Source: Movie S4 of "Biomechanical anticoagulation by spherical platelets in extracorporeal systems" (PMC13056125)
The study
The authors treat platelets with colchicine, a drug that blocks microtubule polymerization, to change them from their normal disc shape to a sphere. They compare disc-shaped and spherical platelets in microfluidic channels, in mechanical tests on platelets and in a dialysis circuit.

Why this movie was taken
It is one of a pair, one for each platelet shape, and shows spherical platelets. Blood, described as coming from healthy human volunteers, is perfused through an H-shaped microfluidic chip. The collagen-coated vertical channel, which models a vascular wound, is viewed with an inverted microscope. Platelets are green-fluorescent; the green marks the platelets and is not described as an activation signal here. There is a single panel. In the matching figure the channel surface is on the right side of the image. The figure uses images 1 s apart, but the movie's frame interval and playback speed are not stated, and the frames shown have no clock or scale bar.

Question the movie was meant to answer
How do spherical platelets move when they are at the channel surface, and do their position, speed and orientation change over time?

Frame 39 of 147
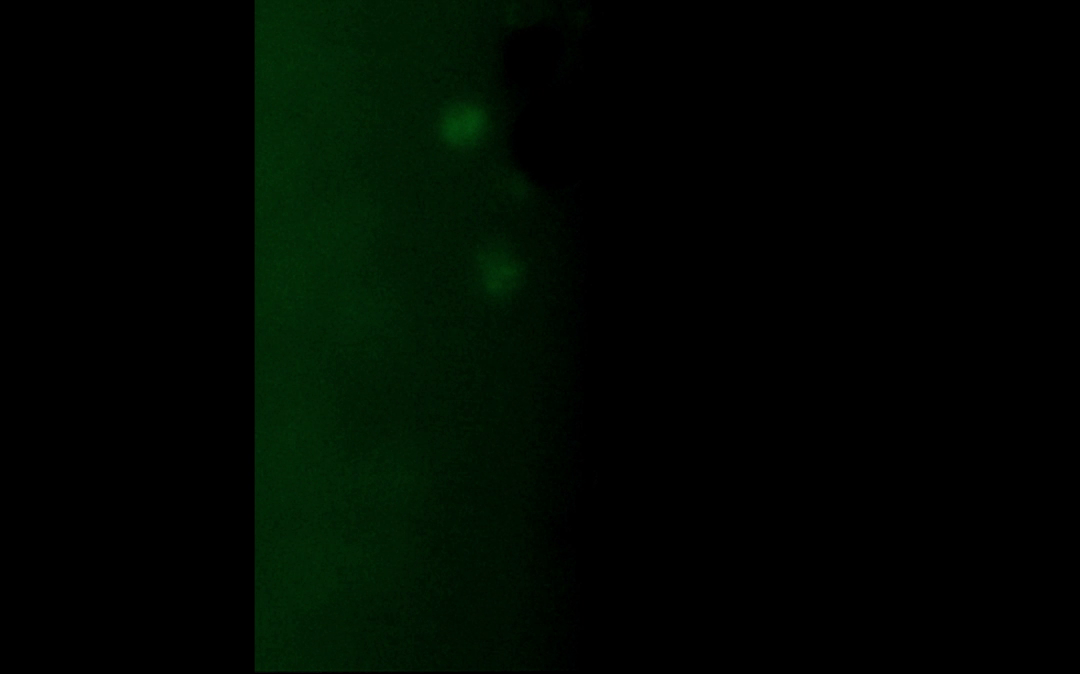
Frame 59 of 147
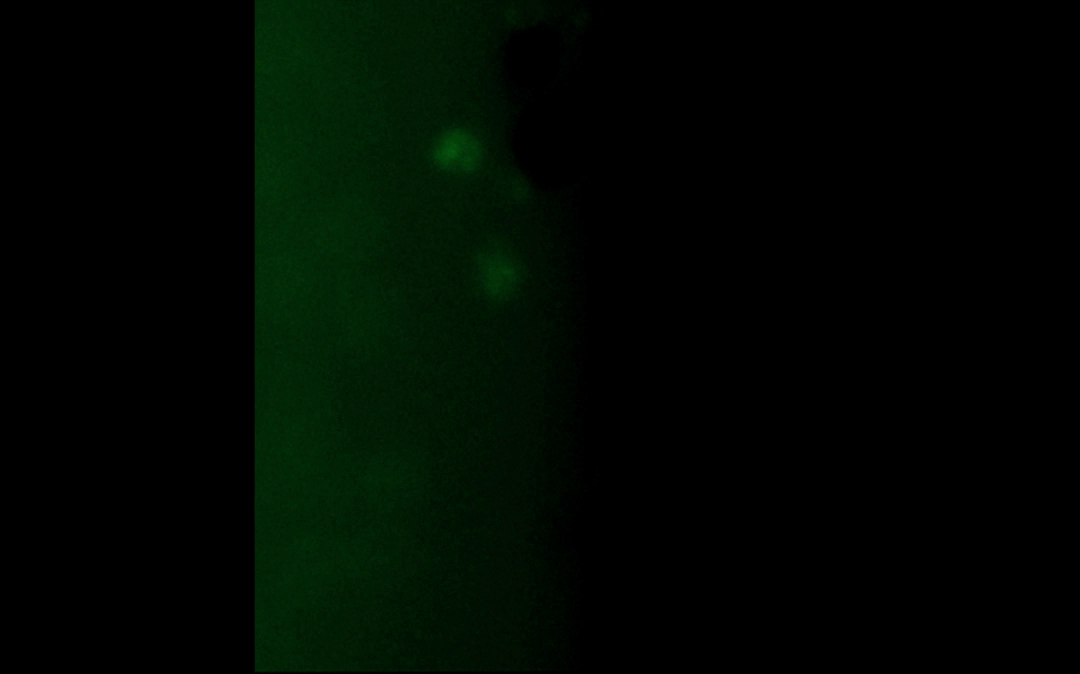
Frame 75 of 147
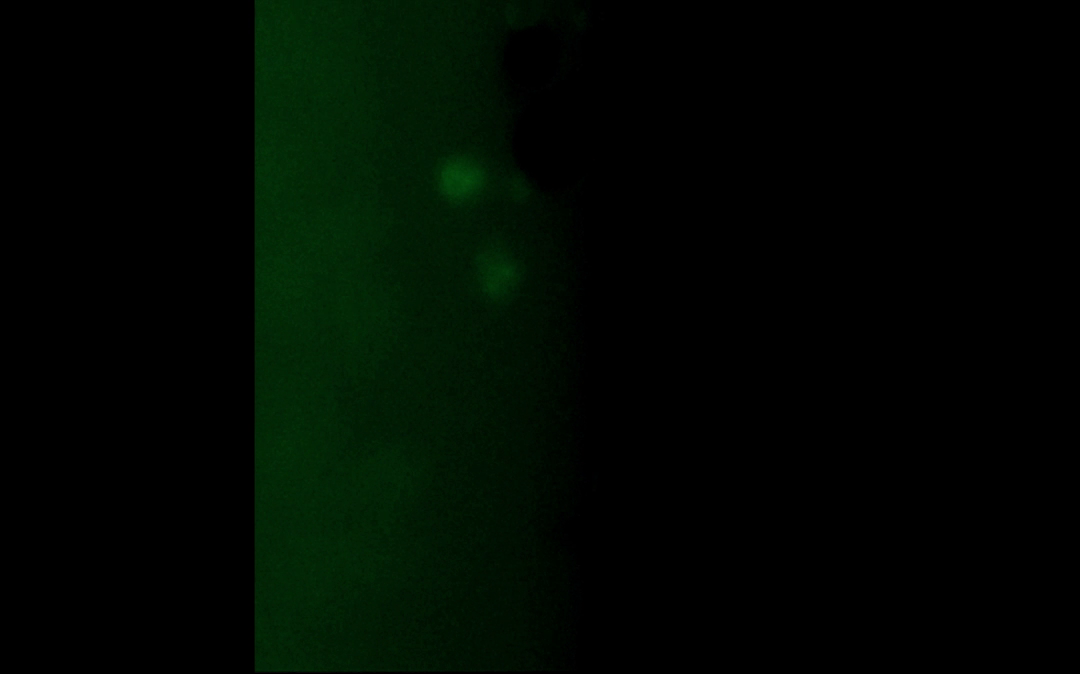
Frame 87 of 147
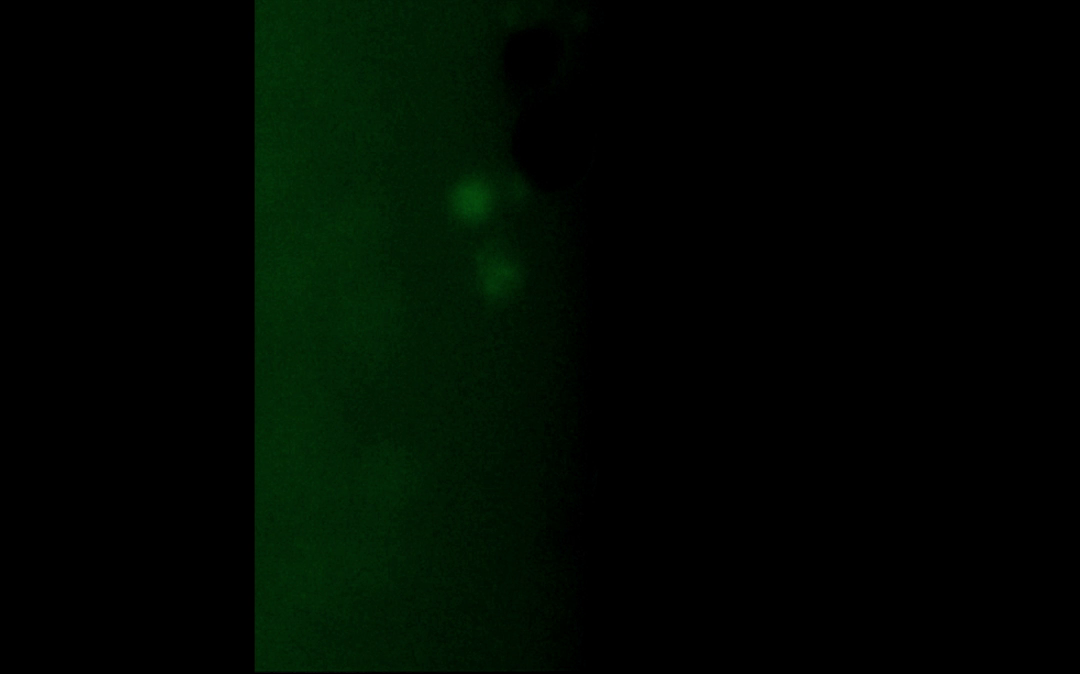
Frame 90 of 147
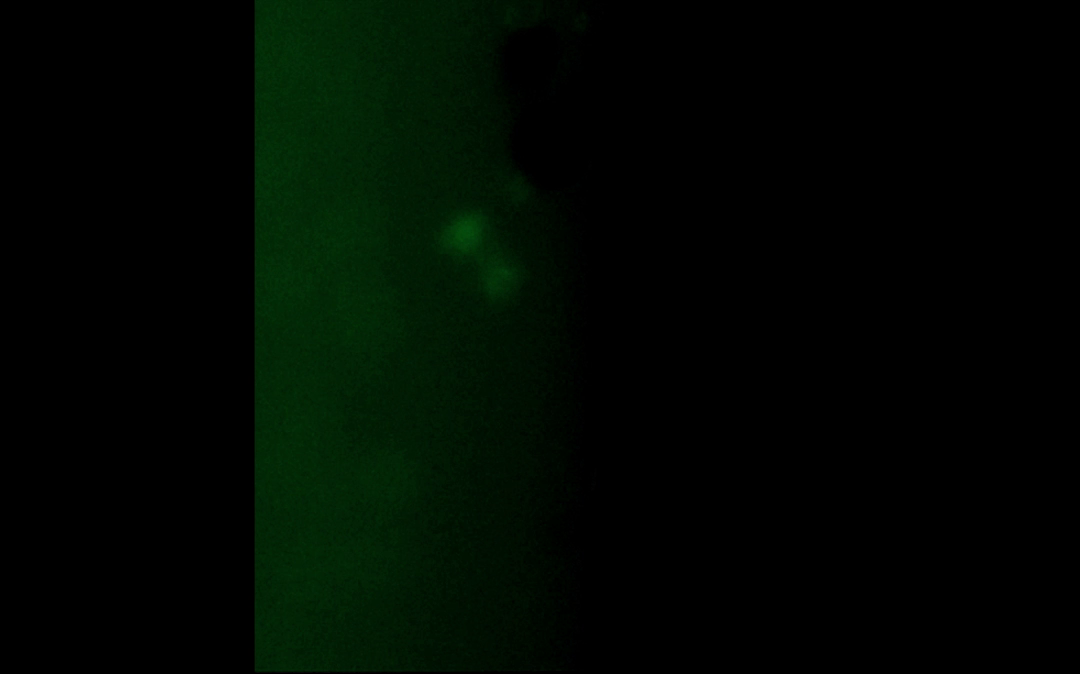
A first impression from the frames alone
A near-spherical platelet spins almost in place, turning more than its advance would require. Frames: the bright/dim internal pattern passes through the same views in the same order at 39-52 and 76-86, consistent with about one full turn over about one and a quarter apparent widths. Its sense is that of near-wall shear. Established: a sphere rolling without slip needs about three widths per turn, and a firmly held cell should barely turn. Inference: the cell is on a swivel-like contact, such as a short tether or tiny adhesive patch, that resists travel more than rotation. This would be a specific consequence of losing the disc's flat face: bonds are loaded and carried away by rotation before a broad contact can form.

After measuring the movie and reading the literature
A rounded platelet turns more than rolling requires
In one movie, one drug-rounded platelet made about one turn that was roughly twice what a ball rolling over the same distance would need, which hints that it was held at a small pivot point, although no such contact can be seen.

The swivel itself cannot be tested in this movie: there is one cell, no view of its contact, no height and no blockade. What can be tested is how much it turned.

A platelet rounded by colchicine is described by the authors as rolling along a collagen-coated wall. A ball rolling without slip turns in proportion to its travel, so the internal bright and dim pattern can test that description.

The turn is real. With repeated frames removed (65 distinct images), the pattern at frames 39-59 returns at frames 76-86 in the same order, with correlations of 0.83-0.88 against a 99th percentile of 0.78 for distant pairs. Views 39 and 76 could be half a turn apart, but 47/82 and 52/86 could not. The bright lobe goes up, left, down, right and up again. Four overlapping windows of this single turn give medians of 310-334 degrees over 37-54 pixels, about 2.0-2.9 times the no-slip need for a 19-pixel radius, or 1.6-2.1 times if sideways wobble counts as travel. Three windows held in all 16 tracker settings, the fourth in 14. Imposed rotations were recovered in 20 of 20 trials, a stationary neighbour gave 12 degrees, and two discoid cells in Movie S3 advanced 70-75 pixels with axis changes of 5 and 23 degrees.

Several results limit the claim. In frames 11-36 the same cell advanced 34 pixels almost without turning. The total over frames 1-86 changed from -684 to +129 degrees with tracker settings, so I withdraw my earlier total. Rotation after frame 87 is aliased.

The cause is inferred. A free sphere turns less than a rolling one, so an excess implies that travel was restrained. The cell centre lies over three widths from the visible channel edge and its rim does not reach the dark patch, so rolling on the side wall is not demonstrated. A point contact on the floor or roof, or an unseen tether, would fit; partly out-of-plane turning is the main rival. That the lost flat face is the cause, or that rotation prevents a broad contact, is untested.

The source plots rotation and displacement for this platelet in SI Fig. S1H,I. Displacement agrees with my track. Rotation, read by eye, is 160-194 degrees where I find 310-334; even so it exceeds no-slip by 1.1-1.7 times. This is not discussed in the passages read. The nearest opened work, on rolling HL-60 cells, reports traction near 1 or its loss, not excess (PMC5349612). What remains new is an excess turn in one rounded platelet.

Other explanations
(a) Partly out-of-plane turning or undersampled steps that mimic a full image-plane turn, about 18%: apparent width changes 30-38 px, the largest steps are 69-78 deg, and total rotation depends on settings; against it, the lobe visits every quadrant in order and three windows held in 16 of 16 settings. (b) Rolling with imperfect traction on an unlabelled or moving neighbour such as the dark patch, about 15%: it lies beside the cell but a 15-25 px gap remains; its motion was not tracked. (c) Exact no-slip rolling, about 9%: needs a radius of 6.5-9.3 px, or the authors' smaller rotation count (about 160-194 deg in the same windows); features at about 15 px argue against the radius. (d) Focus, label, drift or repeated frames, about 3%: the stationary neighbour shows none and repeats were removed.

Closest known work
Nearest opened: PMC5349612, HL-60 cells rolling on P-selectin; same: rotation and translation measured separately, traction judged by r*dtheta/dx (about 1 in traction, 0.5 or less on detachment); differs: another cell, and the stated departure is too little rotation. PMC13056125 (source, opened): same platelet, both quantities plotted, read as rolling. Left as new: rotation in excess of no-slip in a rounded platelet, in one cell. Not opened, search results only: PMC4084525 (model of platelet tethering and rolling), PMC5021522 (platelets tether and translocate on VWF). Platelets flipping or pivoting on tethers and discrete adhesion points is recalled from memory, was not found in checks, and is only a lead.

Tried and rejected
Half turn instead of whole turn: rejected by f47/f82 and f52/f86. Stage, focus or label artefact: rejected by the stationary neighbour. Tracker error on a known rotation: none over 1 deg in 20 trials. Small true cell size: disfavoured by features about 15 px out. Own total of 657 deg for f1-86, and the statement that the authors count about 55% of it: withdrawn as setting-dependent. Rotation after f87: abandoned as aliased. Nine literature searches found no report of excess rotation in platelets, but returned few papers on platelet mechanics, so absence is weak.

